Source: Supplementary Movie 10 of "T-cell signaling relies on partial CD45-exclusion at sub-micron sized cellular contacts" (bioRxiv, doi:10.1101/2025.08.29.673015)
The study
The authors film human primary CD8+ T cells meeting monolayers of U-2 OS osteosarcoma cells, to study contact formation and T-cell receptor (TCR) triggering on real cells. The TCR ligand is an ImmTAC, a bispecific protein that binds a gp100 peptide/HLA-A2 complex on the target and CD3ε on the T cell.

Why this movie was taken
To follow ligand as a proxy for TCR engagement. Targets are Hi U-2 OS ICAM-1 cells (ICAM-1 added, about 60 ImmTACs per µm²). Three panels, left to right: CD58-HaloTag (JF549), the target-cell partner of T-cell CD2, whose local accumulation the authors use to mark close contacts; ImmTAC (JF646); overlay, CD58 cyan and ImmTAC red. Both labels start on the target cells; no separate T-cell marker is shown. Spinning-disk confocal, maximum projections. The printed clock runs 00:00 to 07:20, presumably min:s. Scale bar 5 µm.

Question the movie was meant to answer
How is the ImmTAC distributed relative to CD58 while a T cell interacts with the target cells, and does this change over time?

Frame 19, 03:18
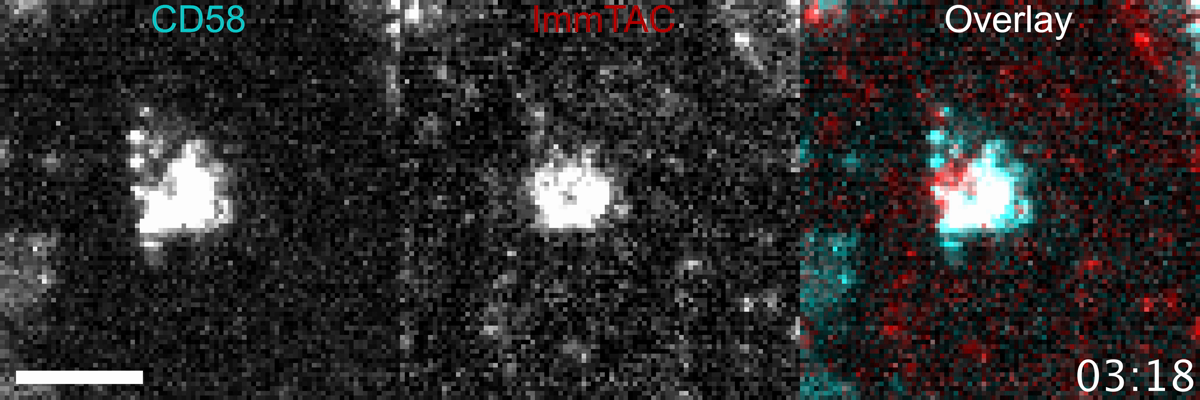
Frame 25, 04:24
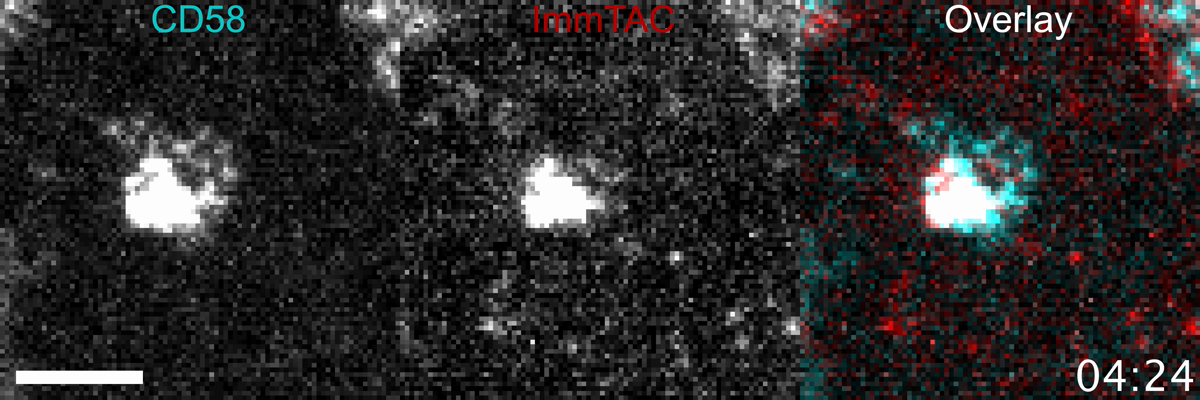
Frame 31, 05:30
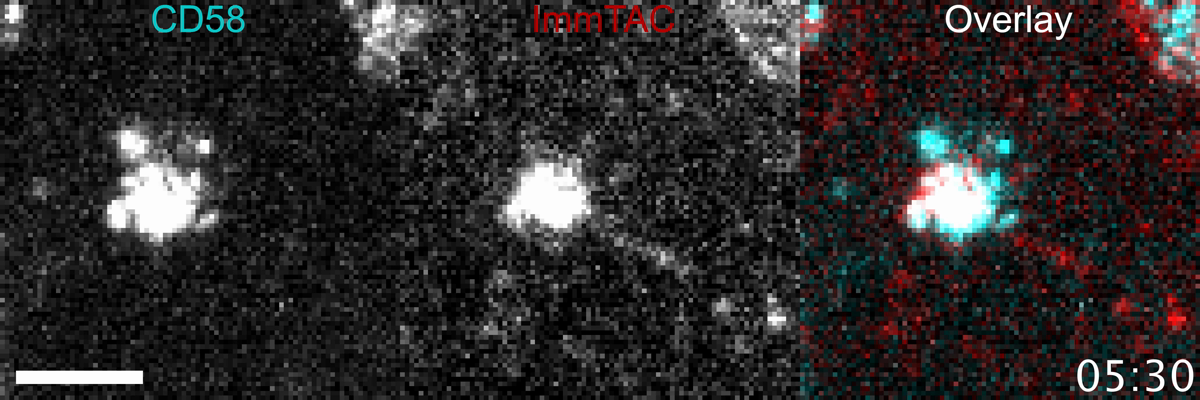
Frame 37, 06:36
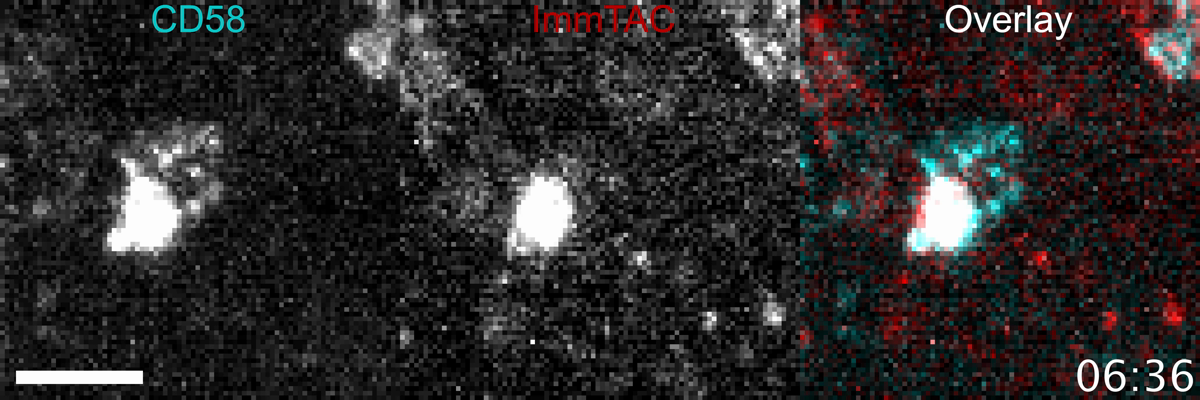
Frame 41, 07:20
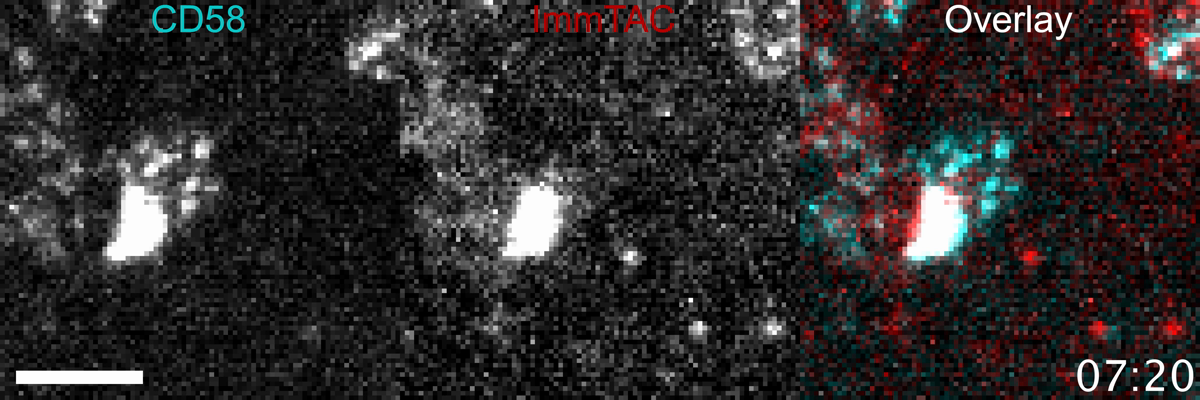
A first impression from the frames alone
Late close contacts keep forming but gather little ImmTAC, unlike the first contacts of the same T cell. Frames: the sub-micrometre CD58 spots at 01:50 mostly carry ImmTAC. From about 04:02 a one-sided field of CD58 contacts is rebuilt in each sampled image and stays ImmTAC-poor to 07:20. CD58 therefore stops predicting ligand capture as the interaction matures. Established: CD58 marks CD2 adhesion, and TCRs can be swept centrally and internalised at synapses. Inference: free TCRs may be depleted at the T-cell edge, local ligand may be depleted, the contacts may be too brief for capture, or the gap may suit CD2 but not TCR/ImmTAC. If general, CD58 accumulation would be a stage-dependent proxy for where TCRs engage.

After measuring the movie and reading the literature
Late T-cell contacts adhere but gather little ligand
In the one T cell that could be measured, after the ligand had been swept into a dense patch, the adhesion contacts beside that patch held about a quarter as much ligand for the same adhesion signal as the first contacts had, a pattern that resembles the known adhesion-rich outer ring of immune synapses.

This rests on one T cell, 1 of 1 movie that shows the ligand. The tests that would settle the cause (a TCR label, raw data, a ligand-supply test, more cells) cannot be run here.

The cell first touches its target through many small CD58 spots, then pulls them into one patch. The first reader saw that the CD58 field left beside the patch carries little ImmTAC, and the pixels agree. For unsaturated CD58 spots of matched brightness outside the core, ImmTAC per CD58 was 0.44 in the first full contact image, 0.61-0.72 in the next two, and 0.16 then 0.10 late; 9 of 9 late images lie below 5 of 5 early ones. Pixel bins agree. The change comes with contraction, at frames 17-19, earlier than the reader said.

Display and bleaching do not explain it: background falls about a fifth, and another contact gains ImmTAC in the same images, though on brighter ground. Late contacts are poor rather than empty: 7 of 9 images exceed a shifted-mask null, but frames 35 and 37 do not, and part of the residue near the core is its halo.

Three results qualify the claim. 'Unlike the first contacts' is too simple: the outermost spots of the first full contact image were already poor (0.23); they then filled, and late ones did not. 'Keep forming' rests on few pixels: areas newly CD58-positive gained under +20 in 8 of 9 late images, against +43 to +73 early, so short age is not the whole cause. And the ZAP70 movie shows no comparable loss at late contacts, in a cell without a single core. Ground between contacts was not clearly depleted of ligand, a weak test.

The best explanation is differential sorting: engaged TCR goes to the core, which moves away from the fan, while CD2-CD58 adhesion continues outside. Only the ligand and CD58 are seen; TCR shortage is inferred.

The source paper's Fig. 4a shows the same cell at the relevant stage, profiles only an early time, and describes a bulls-eye with CD58 and TCR moving inward. In the passages read it neither states nor plots ligand-poor late contacts. It also says bulls-eyes were not seen at physiological ligand levels. A peripheral CD2-CD58 corolla around a TCR core is already described (PMC7295915; PMC12146755), so this is a new case of a known arrangement; what is left as new is the per-contact ratio over time in one cell on a living target. Movie and figure clocks seem to disagree, 22 versus 33 s per image, so no rates are given.

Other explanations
1. Position only, about 15% as sole cause. For: a central-to-outer gradient at frame 9. Against: outer spots rose to 0.61 by frames 11-13 and late ones never did; the same image zone fell from about 110 to 58 raw ImmTAC at matched CD58.
2. Late contacts too young or brief, about 12%. For: turnover, and in frames 23-27 persisting pixels held more (+27 to +30) than new ones (+6 to +14), so age contributes. Against as the whole cause: equally new pixels had +43 to +73 early, and persisting late pixels stayed at +5 to +30.
3. Local ligand depletion, about 8%. For: ground 1.5-2.6 µm from the core was slightly darker than distant ground in the last frames (-3, -3, -7 in frames 37-41). Against: a wider measure of CD58-negative ground was not darker (32-38 vs 30-34, frames 25-41). Weak test: detector floor and autofluorescence unknown.
4. Bleaching, display, registration or focus, about 5%. Against: the nearby contact gained ImmTAC in the same frames and registration was stable. A chromatic z effect is not excluded.
5. A gap that suits CD2 but not TCR/ImmTAC: untested; disfavoured because CD2-CD58 and TCR-ligand spans match at about 13-15 nm.

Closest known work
Nearest opened: PMC7295915 (CD2 Immunobiology, 2020). CD2-LFA3 (CD58) clusters form a ring-like 'corolla' between dSMAC and pSMAC, while some CD2 joins TCR in the cSMAC. Same: peripheral CD58 outside a core holding both. Differs: a review that calls this preliminary and says new TCR complexes emanate from corolla domains, whereas here the domains stay ligand-poor. Left as new: a per-contact ligand/CD58 ratio over time in one cell on a living target.
PMC12146755 (T-cell engagers, 2025; opened): states the dSMAC CD2-CD58 corolla and recruitment of CD2-CD58 by close-contact engagers; the passages read do not report late ligand-poor contacts.
PMC10036606 (microvillar contacts, 2023; opened): contact stages end with footprint contraction and centripetal movement; on bilayers; no ligand-poor late field in the passages read.
PMC12936205 (abstract opening only): most antigen-engaged receptor moves inward and clears.
PMC12993941 (opened for CD58/corolla, no match). PMC12311108 (opened, no corolla passage returned).
The primary corolla paper (Demetriou et al. 2020, recalled) could not be opened and is not relied on; it may already contain the finding.

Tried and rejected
Bleaching and display drift (background down about 20%, neighbouring contact gains ImmTAC). Channel misregistration. Lower CD58 in the fan as the cause (rejected by matching). Late contacts wholly ligand-free (rejected in 7 of 9 images, not in frames 35 and 37). Ligand depletion between contacts (not seen over the footprint, slight near the core in the last frames; weak). Contact age as the whole cause. A matching ZAP70 loss in Movie 11 (not found). TCR in Movie 9 (unresolved).

